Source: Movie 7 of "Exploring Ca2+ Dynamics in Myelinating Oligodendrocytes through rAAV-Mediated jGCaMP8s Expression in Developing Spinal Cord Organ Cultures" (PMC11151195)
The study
The authors built a viral vector that puts the calcium indicator jGCaMP8s under the myelin basic protein promoter, and used it to film calcium in oligodendrocytes in primary rat cultures and mouse embryonic spinal cord slices.

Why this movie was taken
It belongs to a longitudinal series in which the same field of one slice was filmed at 14, 16 and 21 days in vitro (DIV). The XML caption points to the DIV14 movie, but covers all three and no label is visible in the frames supplied, so the day is not certain. Slices came from E12.5 C57BL/6J embryos, were infected at DIV7 and were perfused with saline at room temperature; no drug is mentioned for this series. Single widefield grey-scale panel, 40x objective: jGCaMP8s, brighter when calcium rises. Exposure was 0.5 to 2 s; the frame interval of this file is not stated. No scale bar or clock is visible.

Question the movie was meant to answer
What does the calcium signal do over time in the labelled oligodendrocytes and their processes at this culture age?

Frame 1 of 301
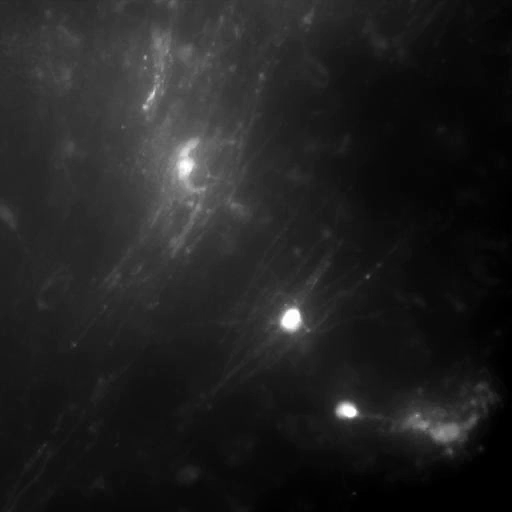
Oligodendrocytes in this embryonic spinal cord slice have switched on the myelin basic protein promoter, which drives jGCaMP8s and marks cells that are differentiating toward myelination. Each cell normally sends out many processes that contact axons and spread into sheaths. In other work, calcium there rises through membrane channels and release from the endoplasmic reticulum or mitochondria, sometimes triggered by axonal activity, and its pattern influences whether a sheath grows or retracts. With no drug mentioned, the recording should probe spontaneous signals, and whether soma and processes act together or as separate compartments.

The central cell has a compact, very bright soma and fine, nearly parallel processes running both ways, probably following unlabelled axons; some may already be sheaths, but a calcium indicator alone cannot show compact myelin. The upper cell has a curved, bright body among similar strands, with beaded segments nearby. The lower cell appears joined by a thin process to a lumpy, brighter mass, perhaps membrane spread out without aligned axons, another cell, or degenerating material.

Somata outshine processes, but a thick cell body holds more indicator, so one frame cannot separate high calcium from strong expression. Changes over time must reveal activity.

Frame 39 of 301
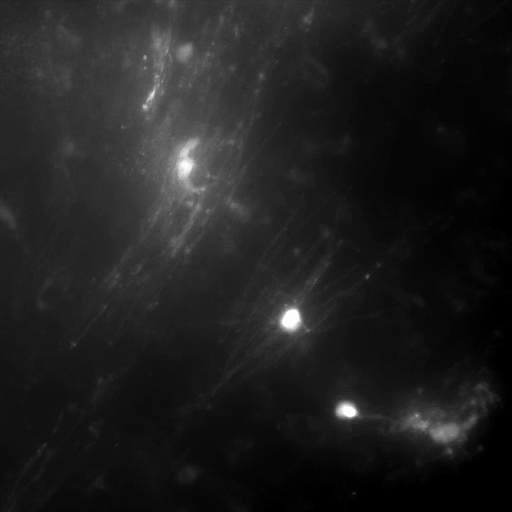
A rounded body, probably the soma of another labelled oligodendrocyte beside the beaded segments above the upper cell, appears to raise its calcium. It was barely above the haze at first, starts to brighten at about frame 20, is halfway up by about frame 26, and is levelling off at frame 39 at nearly three times its starting excess over the haze. Nearby strands stay equally sharp, so a focus shift is unlikely. Such a sustained somatic rise could come from endoplasmic reticulum release prolonged by entry through membrane channels, but the movie does not show the source, and without a frame interval its duration is unknown.

The neighbours do not follow: the upper cell's soma, its processes and the beaded segments show no matching rise, so this looks like one cell's own event rather than a wave or a shared axonal drive. The central and lower somata also look steady, though they are near saturation, which could hide changes. The diffuse haze dims slightly, more likely bleaching than a calcium fall. The beaded segments' persistent brightness tells us more about indicator content than about transients.

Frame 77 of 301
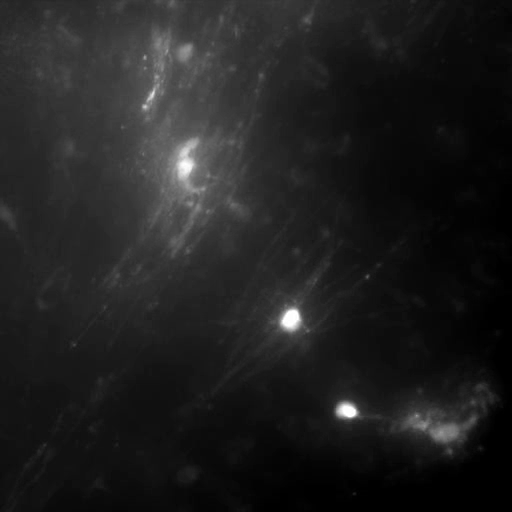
The labelled oligodendrocytes stay mostly quiet, with no clear new calcium transient in any process before the end of this stretch and no spreading wave. The rounded body beside the beaded segments remains bright through frame 77, with no return toward its faint starting level. So its rise now looks like a long plateau rather than a brief spike. Continued calcium entry or slow clearance could sustain it, perhaps helped by the room-temperature saline slowing the pumps, but a cell failing to regulate its calcium would look similar.

The upper cell's strands and the lumpy mass hold their shape and relative brightness, so nothing here shows extension or retraction. The only local hint is at the far tip of the central cell's beaded strand, which starts to stand out by frames 70 to 77. The glow around the central soma shrinks while its saturated core does not, which fits bleaching better than a calcium fall. From about frame 65 the diffuse haze stops dimming and brightens again, by nearly the same amount over bright and dark tissue across the upper part of the field. Added out-of-focus light or a display change explains that better than calcium rising in these cells.

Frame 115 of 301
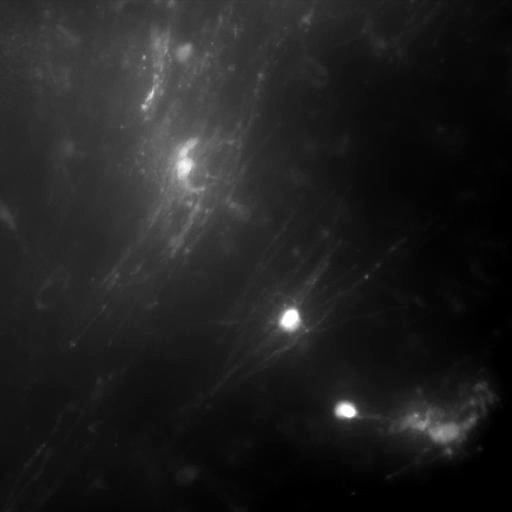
The central oligodendrocyte now raises calcium in individual processes. The tip of its beaded distal strand lights up within a few frames, by about frames 78 to 80, while the bright bead nearer the soma stays level, and it has partly dimmed again by frame 115. On the opposite side, a short stretch of one strand passing beneath the soma brightens at frames 108 to 113, standing out from its parallel neighbours. Thin processes have little volume, so a small local calcium entry or store release could raise their concentration without involving the soma. The saturated soma, however, could hide a shared rise.

Near the lower cell, a thread below the lumpy mass, not discernible at frame 77, lights from about frame 100 with a bright end. It need not be new growth. The mass itself starts a slow rise after frame 80, which could be calcium in another cell's processes. Neighbouring strands do not sharpen together, so a focus shift alone is unlikely. No wave links these sites. The rounded body near the beaded segments stays bright, while the upper soma dims a little between about frames 95 and 120 and the lower soma shows no clear transient.

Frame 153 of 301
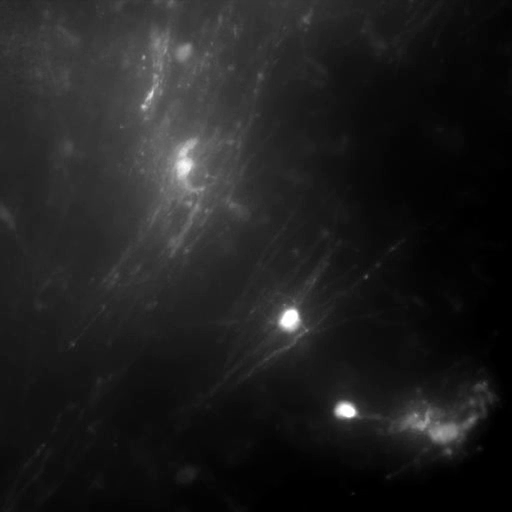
The calcium rise in the strand beneath the central oligodendrocyte's soma now spreads along that branch. By frame 115 only a stretch just outside the soma was lit. The part against the soma follows between about frames 125 and 143, and the outer part by about frame 140, so by frame 153 one long continuous length is brighter than its parallel neighbours. The rise therefore seems to begin partway along the branch and widen in both directions. Nearby strands do not sharpen to match, so a focus shift explains this poorly. Local entry through membrane channels, amplified by store release, could raise calcium along this thin branch or young sheath while adjacent ones stay low. The saturated soma could hide its own part in the event.

The tip of the beaded strand on the opposite side brightens again between about frames 120 and 130, a second event at the same site, and the thread below the lumpy mass stays lit. The mass also keeps brightening slowly, more in some lobes than others. The rounded body near the beaded segments holds its plateau and the upper soma stays level, while the surrounding haze dims slowly, as bleaching would produce.

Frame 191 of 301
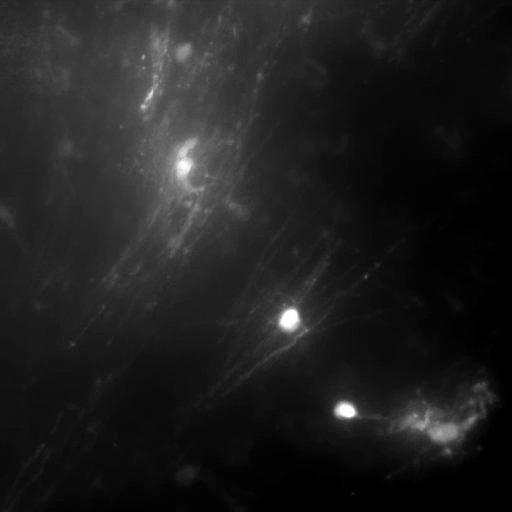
The central oligodendrocyte's calcium rise beneath its soma keeps creeping outward along the same branch. The outer length comes up progressively between about frames 140 and 190, covering roughly two soma widths, and at about frames 165 to 172 the continuation past the bright junction on the other side of the soma also becomes clearer. Such slow advance suggests successive local entry or store release along the branch rather than one fast wave. The beaded strand does the reverse at its tip, which fades between about frames 159 and 172 as pumps and exchangers probably clear its calcium. Opposite changes in neighbouring branches are hard to explain by bleaching or a uniform focus shift.

At the upper right edge of the field a separate strand brightens along its visible length at about frames 182 to 191, while the thread below the lumpy mass begins to dim, so its earlier appearance was not lasting growth. The upper cell's soma starts a slow rise from about frame 150, and the lumpy mass continues to brighten. The haze dims meanwhile, so these are not illumination changes. The rounded body keeps its plateau.

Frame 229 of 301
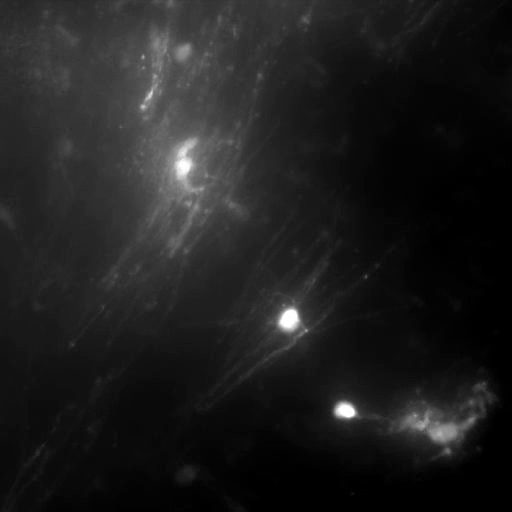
The upper oligodendrocyte now shows a slow calcium rise in its soma, while the central cell's processes are comparatively quiet. The upper cell's bright core widens steadily to frame 229 although the haze around it is level or dimming, so bleaching and lamp changes do not explain it. A thicker cell body needs more calcium to brighten, so sustained entry or store release could be building up there. From about frame 205 a long process leading away from this cell also begins to emerge, its middle length first.

In the central cell, the strand beneath the soma is still bright along its length, so its rise, like the rounded body's plateau, has lasted rather than flickered. The far tip of its beaded strand stays dim. The strand at the upper right edge stays lit, whereas the thread below the lumpy mass goes out between about frames 191 and 215, showing that these cells can clear a local signal. The mass itself has levelled off. Different strands therefore gain and lose signal at different times, which suits local calcium better than a tilt or focus drift. No process visibly extends or retracts.

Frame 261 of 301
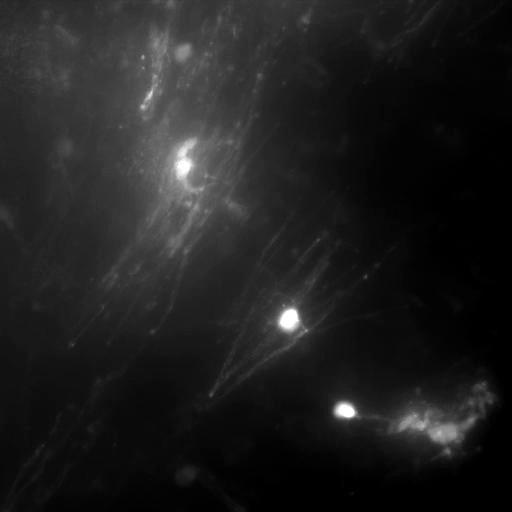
Calcium now rises in several oligodendrocyte processes within a short time, most clearly in a new branch of the central cell. A bright spot appears at the far lower-left end of its process bundle at about frames 236 to 240. The strand behind it then lights progressively, reaching about three soma widths back toward the cell by frame 252, so a front does seem to travel inward from the tip. Local entry at the tip, carried along by store release, could do this. A roughly collinear stretch beyond the soma lights almost all at once at frames 259 to 262. The earlier strand beneath the soma stays fully bright.

Other sites join in. A streak in the lumpy mass jumps at frames 232 to 235, a short strand above the central soma brightens from its tip inward at frames 235 to 253, and the long process below the upper cell gains its bright end at about frames 240 to 250, after its middle length. Such clustering across cells could reflect shared axonal drive, but that is untested. The upper soma keeps rising, while the glow around the saturated central soma barely changes until about frame 258. The newly visible lengths are more likely existing processes lighting up than growth.

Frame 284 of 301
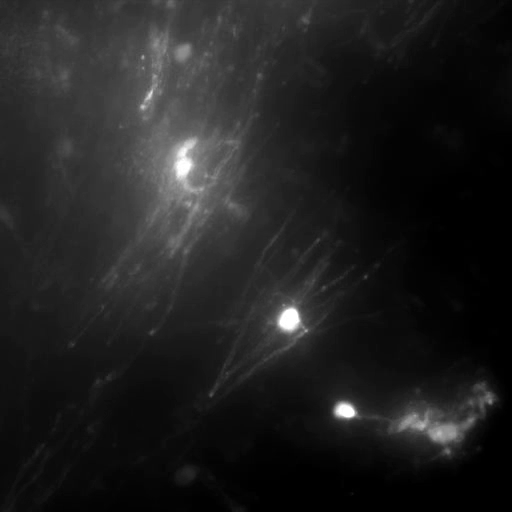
Both main oligodendrocyte somata now appear to raise calcium while separate stretches of process light up. The glow around the central soma, flat before about frame 258, climbs to about frame 272 and its saturated core widens. The upper soma rises further and levels off near frame 284. The haze away from these cells barely changes and the lower soma hardly rises, so a lamp or display change is unlikely. Calcium reaching the cell body from active branches, or release within the soma, could cause this, but the order does not show which.

Beside the upper cell, a thin, bent strand lights in its outer half at frames 259 to 263 and nearer the curved body by about frame 278. Near the central cell, a short beaded segment on its upper-right side appears at frames 276 to 281 between strands that barely change, its middle first and its ends slightly later. Such restricted rises fit local channel entry or store release in a branch or young sheath. The tip-first branch and its stretch beyond the soma stay bright. The far end of the lumpy mass also brightens, while the strands at the upper right edge soften. The rounded body keeps its plateau.

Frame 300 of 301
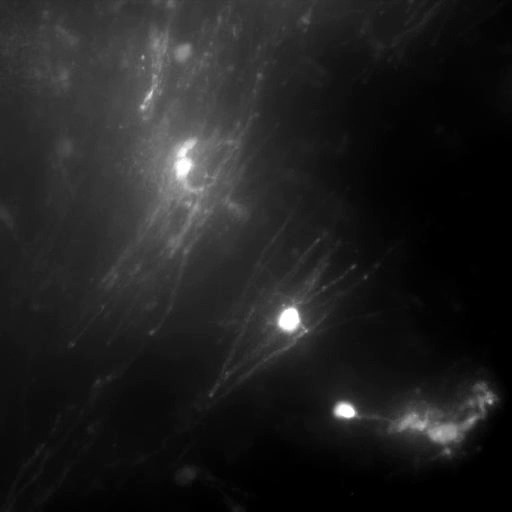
The beaded branch on the upper-right side of the central oligodendrocyte extends its calcium rise in both directions. Its middle lit first; the outer end becomes a distinct bright spot at about frames 283 to 288, and the stretch back toward the soma brightens between about frames 284 and 292. A rise that starts partway along and spreads, rather than one beginning at the tip, fits this best. The glow around the central soma also keeps climbing to the end, so soma and branch rise together here, though saturation hides the soma's own time course. The far end of the lumpy mass brightens sharply at frames 284 to 293, again with no matching rise in the lower soma.

Meanwhile the bent strand beside the upper cell partly fades, and the collinear stretch beyond the central soma loses about half its signal while the tip-first part stays visible. Pumps and exchangers are probably clearing calcium there. The upper soma holds its raised level, and the rounded body is still bright.

Overall, the movie favours slow rises that begin in single branches at different times, with late, gradual rises in two somata and one early somatic plateau. No wave crosses the field, and no process visibly grew or retracted.

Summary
Oligodendrocytes expressing jGCaMP8s from the myelin basic protein promoter extend long, roughly parallel processes, probably along unlabelled axons. In other work, the pattern of calcium in young sheaths predicts growth or retraction (reviewed in PMC10767123). Here, a rounded body, probably a soma, brightens at frames 20 to 40 and stays bright to the end, as sustained entry or slow clearance would produce. The central cell then shows activity branch by branch. The tip of a beaded strand lights near frame 78, dims, recovers by frame 130 and fades by frame 172. A strand beneath the soma lights partway along at frames 108 to 113 and spreads both ways until about frame 190. At frames 236 to 252 another branch lights from its tip inward, and at frames 276 to 292 a beaded branch lights from its middle outward. The upper soma rises slowly from about frame 150 and the central soma's glow from about frame 258. A lumpy mass near the lower cell brightens in steps from frame 80. No wave crosses the field, and no process clearly grows or retracts.

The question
The movie answers mostly. Calcium rises slowly in single processes at different times, and most rises last; frames 108 to 190, 236 to 262 and 276 to 292 show this best. A few are shorter, including the beaded tip and the thread below the lumpy mass (frames 100 to 215). Processes can act without an obvious somatic rise early on, but late in the movie two somata also rise, so the compartments are not simply independent; saturation of the central soma leaves the order uncertain. Static structures keep nearly the same sharpness, so focus drift is not the main cause. The file order in the series makes this the DIV14 recording most probably. The frame interval is unknown, so rates cannot be given. If every frame is a separate exposure of at least 0.5 s, signals lasting a hundred frames last nearly a minute or more, far longer than the few-second local transients reported in neuron-free cultures (PMC7438061).

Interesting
Rises begin in different places: at the tip in one central-cell branch, partway along in two others, and in the middle length of the long process below the upper cell, whose bright end comes later. So entry is unlikely to be confined to process ends. The bright ends could be cytoplasm-rich sheath edges or thicker regions holding more indicator. I am fairly sure of the order and unsure of its cause. A calcium-insensitive co-label with paranodal Caspr staining would test it.

More sites are lit late than early. The central and upper somata also brighten, to differing degrees, during the recordings of this field listed for DIV16 and DIV21, whereas most somata in the separate untreated DIV14 slice stayed level or dimmed. Repeated slow rises could be spontaneous, or a response to light or cool saline. My confidence in the cause is low. Varying light dose and temperature would separate these.

Several sites in different cells light between about frames 232 and 250, and others near frames 259 to 263. Shared axonal drive could cluster them, but so could chance, and compression blurs exact onsets. Comparing onset times with and without tetrodotoxin in the same field would test it.

The lumpy mass may be a second cell rather than debris: the DIV21 recording shows a compact body with looping processes in about the same place. The rounded body is not recognisable in the later recordings, which would fit a failing cell, but the tissue has shifted. I am moderately sure of the first and unsure of the second. A nuclear stain with a death marker would decide.

